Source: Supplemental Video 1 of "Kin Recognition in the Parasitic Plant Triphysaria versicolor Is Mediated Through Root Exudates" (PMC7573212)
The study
Triphysaria is a facultative root parasite with a broad host range. Its parasitic organ, the haustorium, is the structure that attaches to and invades a host root. The authors study how Triphysaria roots respond to roots of other species and to roots of other Triphysaria, and test root exudates and oxidase enzymes in haustorium assays.

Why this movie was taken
It is the host-root case of a pair of time-lapses; the other uses a Triphysaria root as the target. Two T. versicolor seedlings were aligned to grow towards the root of a host plant, Medicago truncatula. From this set-up, the single thick root on the left should be Medicago and the two thinner roots on the right Triphysaria; the frames carry no species labels. No fluorescent marker is mentioned; roots appear pale on a dark background. One panel. The printed clock (hr:mm) runs from 00:00 to 24:00 over 289 frames, about 5 min per frame. Scale bar 0.5 mm.

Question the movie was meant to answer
How do the Triphysaria roots grow, and does their form change, when placed near a Medicago root; if so, when and where?

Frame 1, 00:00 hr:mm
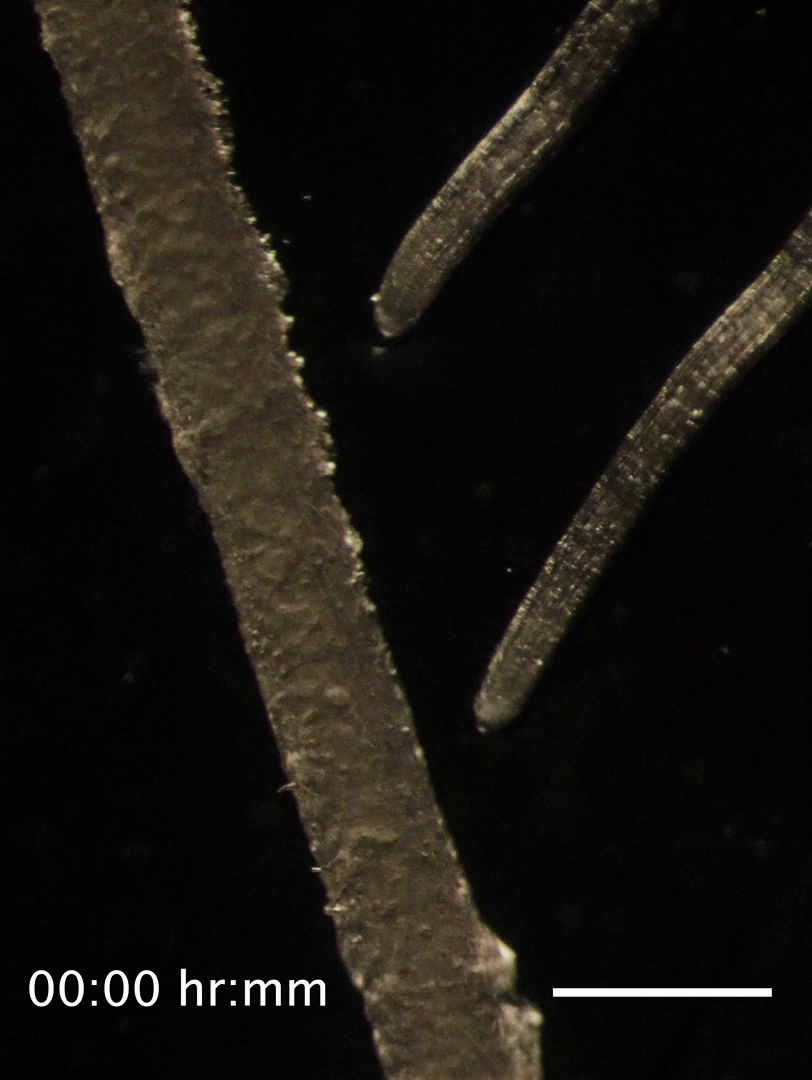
Two parasite seedlings have been set to grow toward a potential host, and at time zero their roots are still ordinary foraging roots. Each Triphysaria root, about 0.12 to 0.15 mm thick, ends in a smooth, tapered tip where a cap covers the meristem; behind it, cells lie in long files, as expected of a root that lengthens by division at the tip and elongation just behind. The presumed Medicago root is about twice as thick, with a rough surface and no tip in view, so this is probably a mature stretch.

Neither parasite touches the host: the lower tip stands roughly 0.13 mm away and the upper 0.18 mm, so any early response would have to travel through the medium. In Triphysaria and its relatives, host-derived quinones and phenolics, some probably released or activated by oxidases, are known to trigger haustorium formation. Root elongation then stops for a time, the cortex swells and epidermal cells grow out as haustorial hairs, with haustoria formed within about twelve hours of exposure to Arabidopsis roots (PMC1325228); invasion follows later.

None of this is visible yet: both tips are slender, without swelling or a tuft of hairs. The test is whether elongation continues or gives way to local swelling and hairs, and whether that happens before or after contact.

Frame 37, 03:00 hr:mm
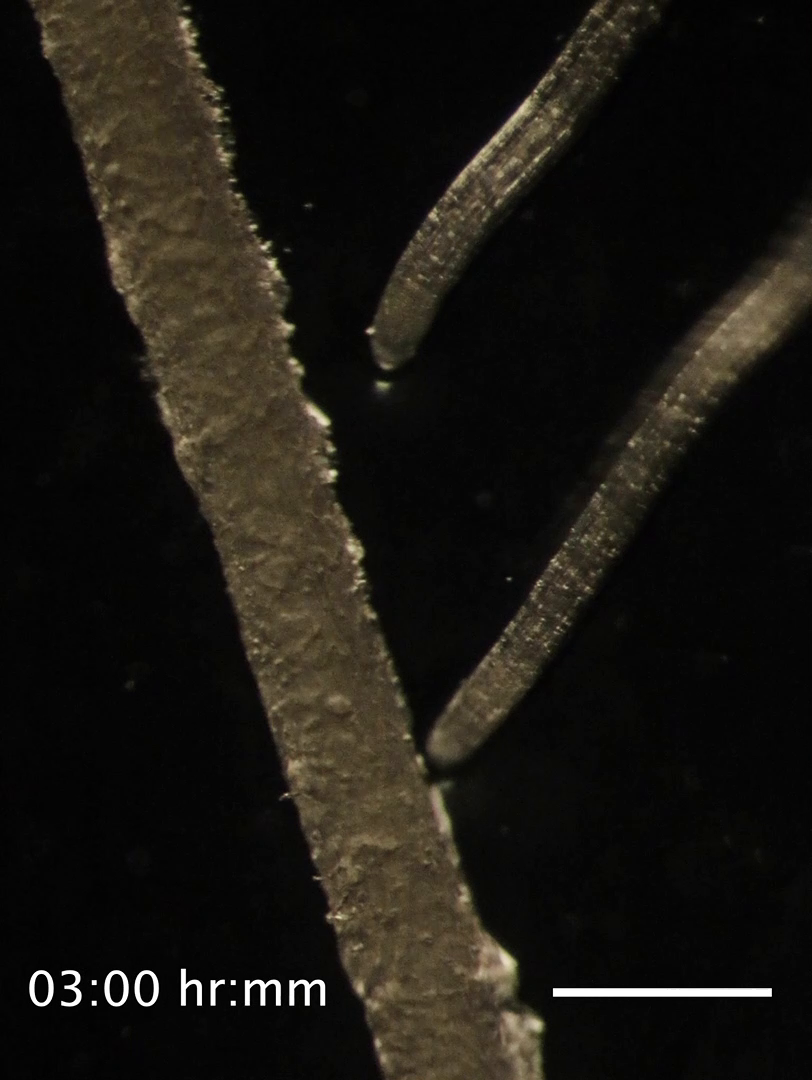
Both parasite roots are still growing from their tips, but elongation is slowing before either clearly touches the host. The upper root advances about 0.06 to 0.07 mm, more than half of it in the first hour. From about 01:00 it does not stop but settles to a slow pace, near 15 µm per hour against 40 at the start, and ends roughly 0.15 mm from the host. The lower tip travels about 0.11 mm, also slowing, and is now almost against the host surface. From about 01:30 its older part goes out of focus, probably by lifting off the medium, so some of this approach may be passive shifting rather than growth or steering.

The upper root's slowdown across a gap fits a diffusible host signal that restrains cell elongation, an early part of the haustorial response. Transfer stress, drying or light could do the same, and this movie alone cannot exclude them. Neither root has swollen or produced haustorial hairs, so the cortex and epidermis show no visible commitment to a haustorium yet.

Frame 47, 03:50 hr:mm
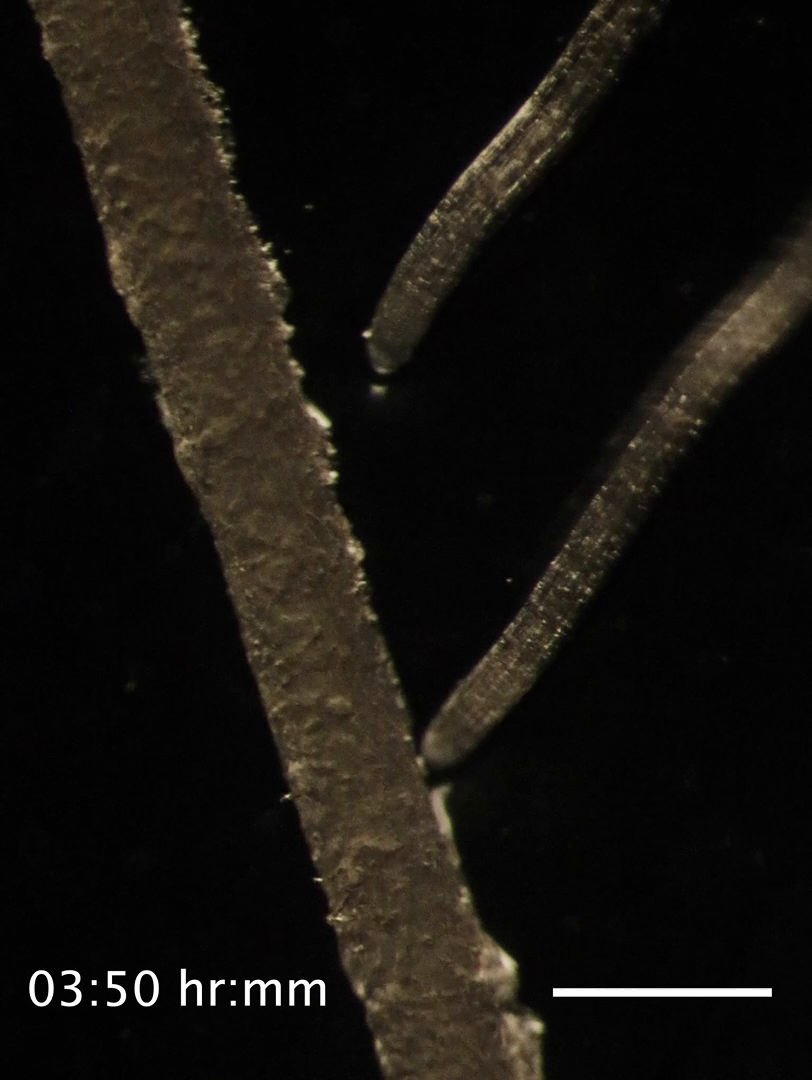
Both parasite roots are elongating only slowly and have not yet changed form. Over these 50 minutes each tip creeps forward about 0.01 to 0.015 mm. For the upper root that is about a third of its first-hour pace but no slower than its pace over the past two hours, so its growth has settled at a low, steady rate and is not fading to a halt. The lower tip now sits at the host's edge, where it may be touching, though a view from above cannot prove contact. From here its slow growth could simply reflect a mechanical barrier. The upper root is the more informative of the two, because it is equally slow with open space still between it and the host.

Cells behind the upper tip have therefore probably cut back their lengthwise expansion without a touch cue, consistent with a diffusible host signal, although general stress still fits. Both roots keep their slender outline and smooth epidermis, with no swelling or hairs. If a haustorial programme has begun, it is still at a stage this movie cannot show, such as signalling, gene expression or early wall changes.

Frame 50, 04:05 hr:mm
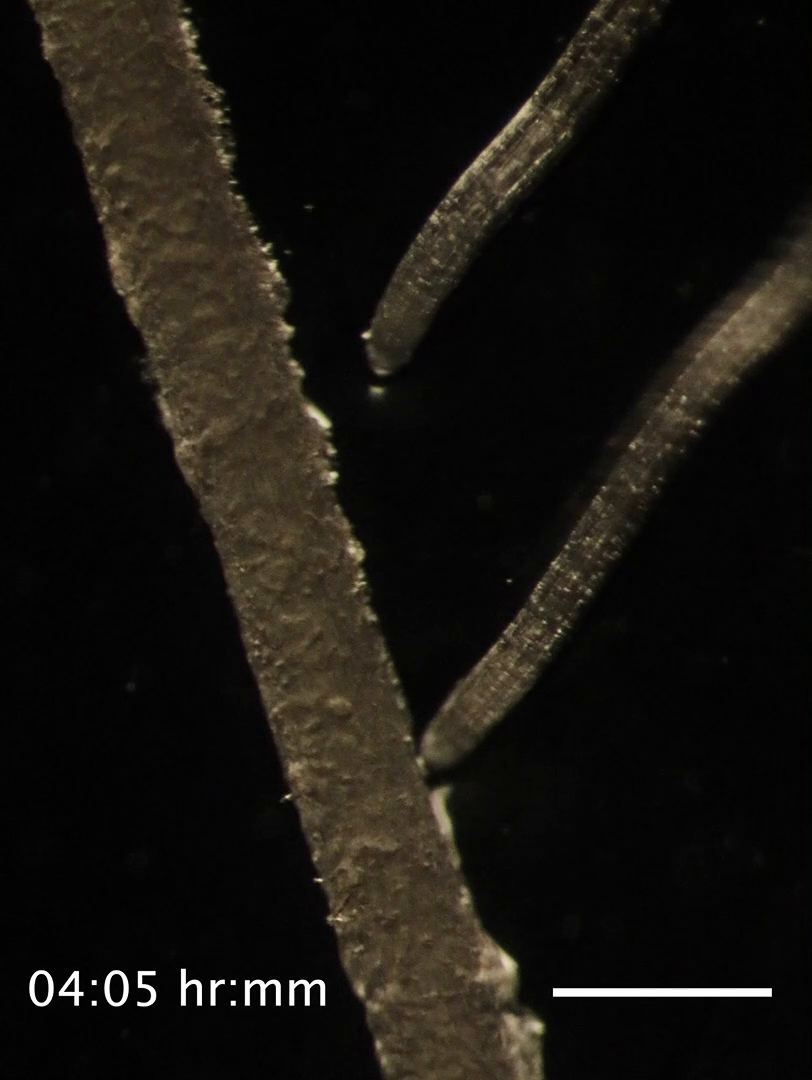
Neither parasite root changes form in these 15 minutes, and elongation stays slow. The upper root's tip advances only about 2 to 4 micrometres, against roughly 10 at its first-hour pace. That is close to the limit of what can be resolved, but it fits the slow creep of the previous hours continuing, with the gap to the host still open, rather than a complete stop.

The lower tip remains at the host's edge without bending, flattening or sliding along it, which gives no sign that it is pushing hard against the host. Both roots keep their width and smooth epidermis. The cortical cells have therefore not visibly shifted from lengthwise to radial expansion, and no haustorial hairs have emerged. Reduced elongation still precedes any visible haustorium, but its cause, host signal or stress, remains open.

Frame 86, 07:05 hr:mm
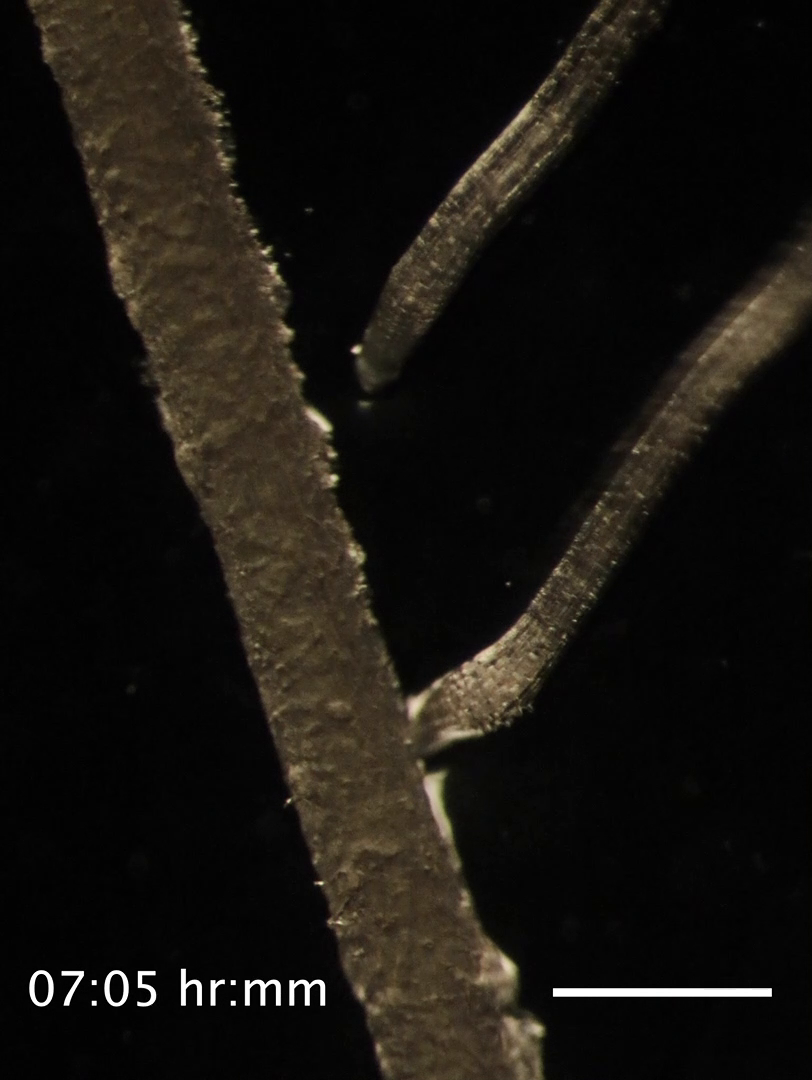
The lower Triphysaria root has switched from lengthening to local radial growth, its first visible step toward a haustorium. Just behind the tip, its flank begins to bulge at about 04:35 to 05:05, and by 07:05 the root there is roughly 0.17 mm wide, up from about 0.12 mm. Cortical cells are probably expanding sideways as their walls and microtubules reorganise.

Swelling is greater on the flank away from the host, and the root end turns more squarely toward the host while its tip shifts along the surface. Unequal expansion probably drives this bend, although pressure against the host may contribute. From about 06:35, short projections roughen the outer flank, probably the first haustorial hairs. The tip now looks joined to the host, but a liquid film could be bridging them; invasion is not visible.

The upper root keeps growing at its slow, steady pace, about 0.04 mm in three hours, and bends slightly. By 07:05 a faint shoulder just shows on its host-facing flank, where the root is becoming a little wider than its shaft; hairs are absent. Close proximity or contact may therefore speed the response, but swelling began with the lower tip already at the host, so this root cannot separate touch from chemical cues.

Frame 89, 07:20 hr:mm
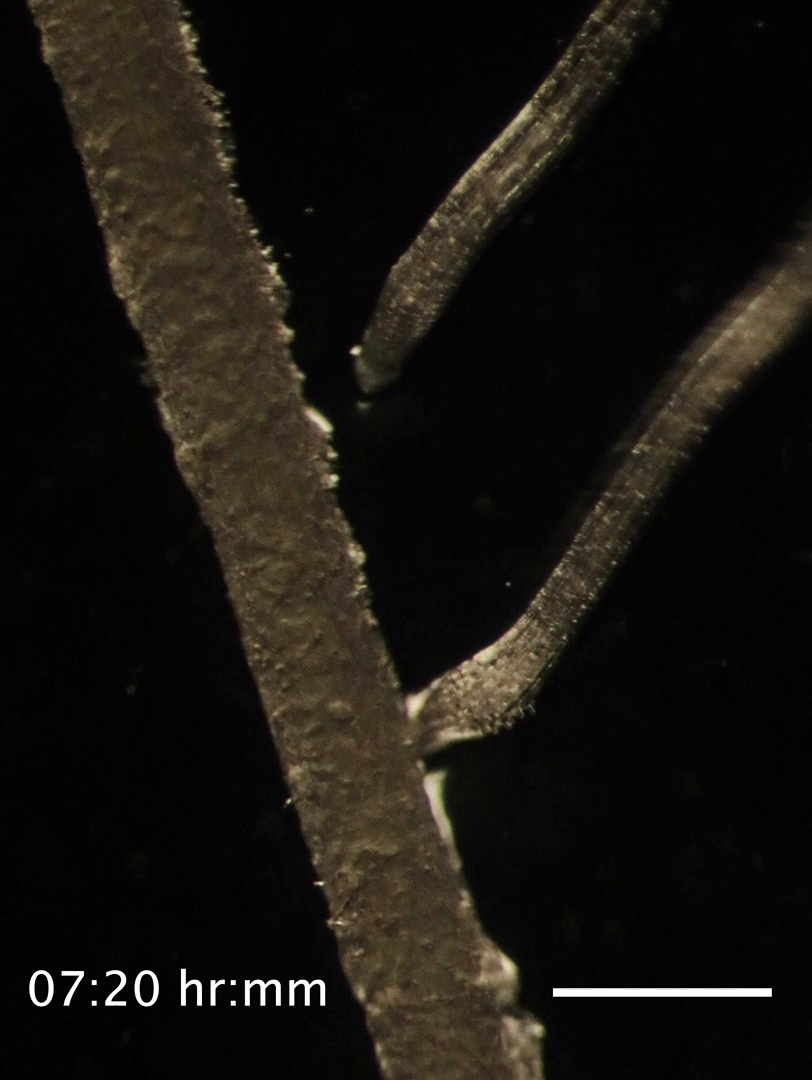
Epidermal cells on the swollen flank of the lower Triphysaria root are continuing to grow outward, which strengthens the earlier reading of these projections as young haustorial hairs. Over 15 minutes the fringe on the side away from the host becomes slightly longer and more clearly divided into separate fingers. The gain is only about 10 µm, close to what can be resolved here, but it fits the roughly 1 µm per minute typical of tip-growing root hairs in other plants. Such hairs probably extend by delivering new membrane and wall material to their tips.

The swelling itself does not measurably widen, and the root end stays at the same place on the host. Hair outgrowth is therefore easier to detect than cortical expansion over this short interval, though the cortex may still be expanding slowly. The upper root remains slender, nearly stationary and without clear hairs, so the two parasites are still out of step.

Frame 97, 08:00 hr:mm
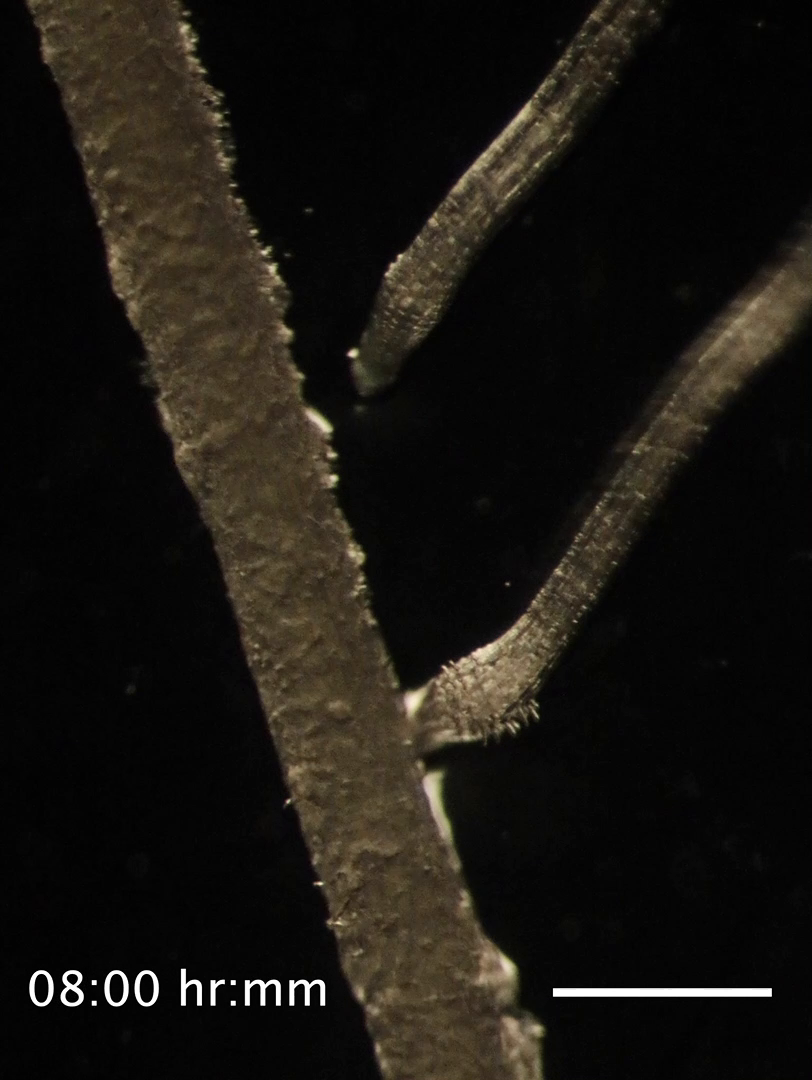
The lower Triphysaria root is now putting out an unmistakable tuft of haustorial hairs, confirming the reading of the earlier projections. Over 40 minutes the hairs on the outer flank lengthen steadily from roughly 20 to 40 µm, about 0.5 µm per minute, a plausible pace for tip growth. Shorter projections also appear on the opposite flank and make the surface between them more bristly. Epidermal cells around much of the swelling are therefore responding, including those facing away from the host, so each cell need not touch the host to form a hair. The hairs occupy the swollen zone just behind the tip and leave the end at the host bare. In related parasites such hairs help grip the host, but these visible ones have not reached it.

The swelling itself also widens by about a tenth, to nearly 0.2 mm, so cortical expansion and hair outgrowth run together. The upper root's tip creeps only a few micrometres, but the shoulder behind it becomes more pronounced and its surface more knobbly as the root there widens from about 0.145 to nearly 0.16 mm. This is local cell expansion across an open gap of about 0.09 mm. Clear hairs are still absent there.

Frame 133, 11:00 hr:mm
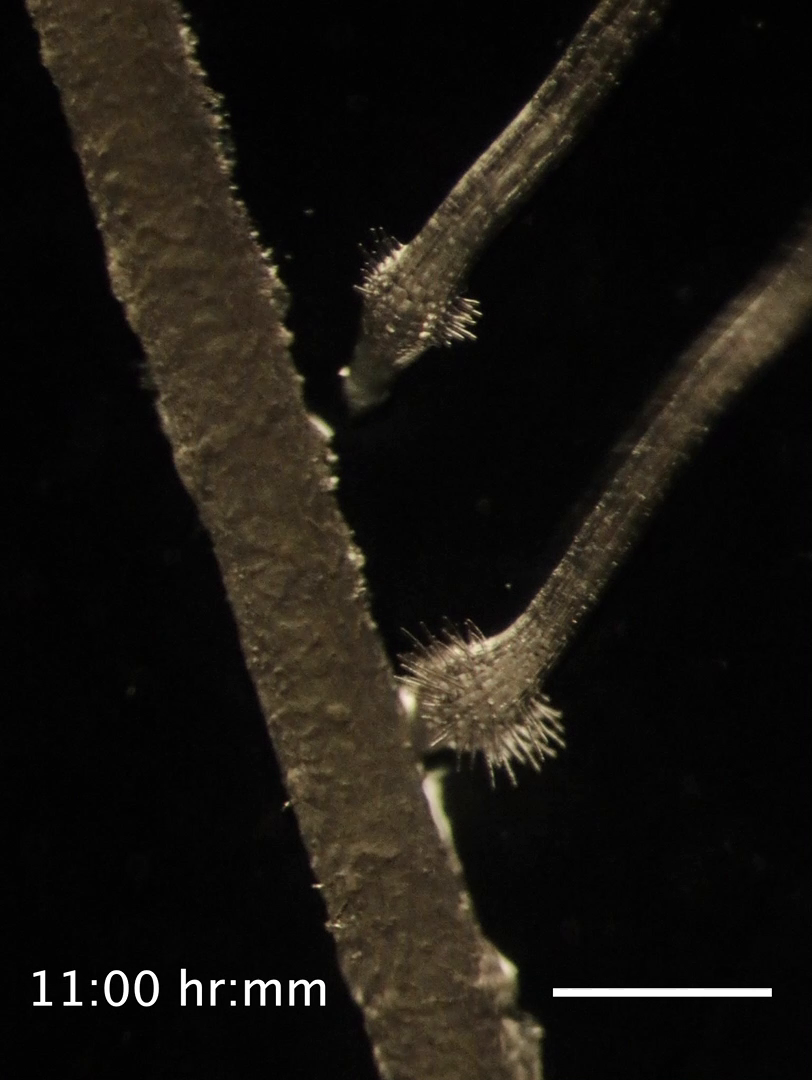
The upper Triphysaria root has now entered the haustorial programme without its tip visibly touching the host. The shoulder seen earlier was its start: cells there bulge further, short projections appear around 08:30 to 09:00, and by 11:00 hairs up to roughly 80 µm ring a swelling about 0.19 mm wide. Its tip meanwhile keeps advancing about 0.04 mm, as slowly as before, and a gap of roughly 0.06 mm remains, so contact is not needed for swelling or hair outgrowth. Cells in the swelling thus expand sideways while some cells near the tip still lengthen. A diffusible host signal now explains this better than general stress, although there is no host-free root here for comparison. Onset about two hours after the lower root could reflect the greater distance.

In the lower root, hairs reach about 0.1 mm and cover the enlarging swelling. By 10:30 to 11:00, some on the host-facing side extend to the host's edge, where they could begin anchoring it.

Both tips stay bare, suggesting that cells just behind the meristem are the competent ones. Invasion is not visible.

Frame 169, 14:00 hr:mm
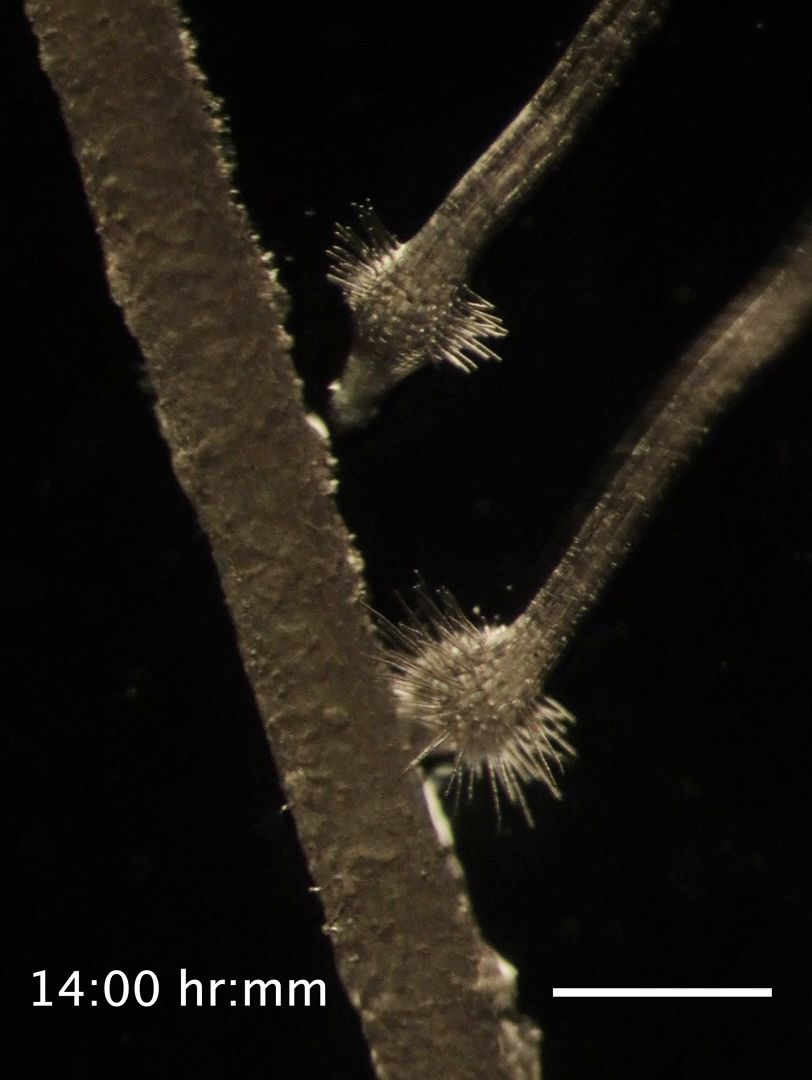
Both Triphysaria roots are now enlarging haustoria they have already started, and their epidermal cells put most of the visible growth into the hairs. On the lower root, the longest hairs extend from about 0.1 to 0.16 mm, a steady 0.3 µm per minute or so, as the swelling grows rounder beneath them. Its host-facing side closes up against Medicago, and several hairs now overlap the host's edge. They could be gripping it, but from above some may simply pass over the surface.

The upper root follows the same course: hairs reach roughly 0.12 to 0.14 mm and the swelling widens modestly, to about 0.23 mm. Its bare tip advances about 0.045 mm, at least as fast as before, and leaves only a sliver of gap, near 0.01 mm, at the host's nearest bump. The neck between tip and hair ring lengthens, so residual elongation there probably drives the approach, though unequal swelling could help.

In both, the shaft behind stays slender, so the response remains confined to a short subapical zone. Medicago shows no visible reaction, and penetration cannot be seen.

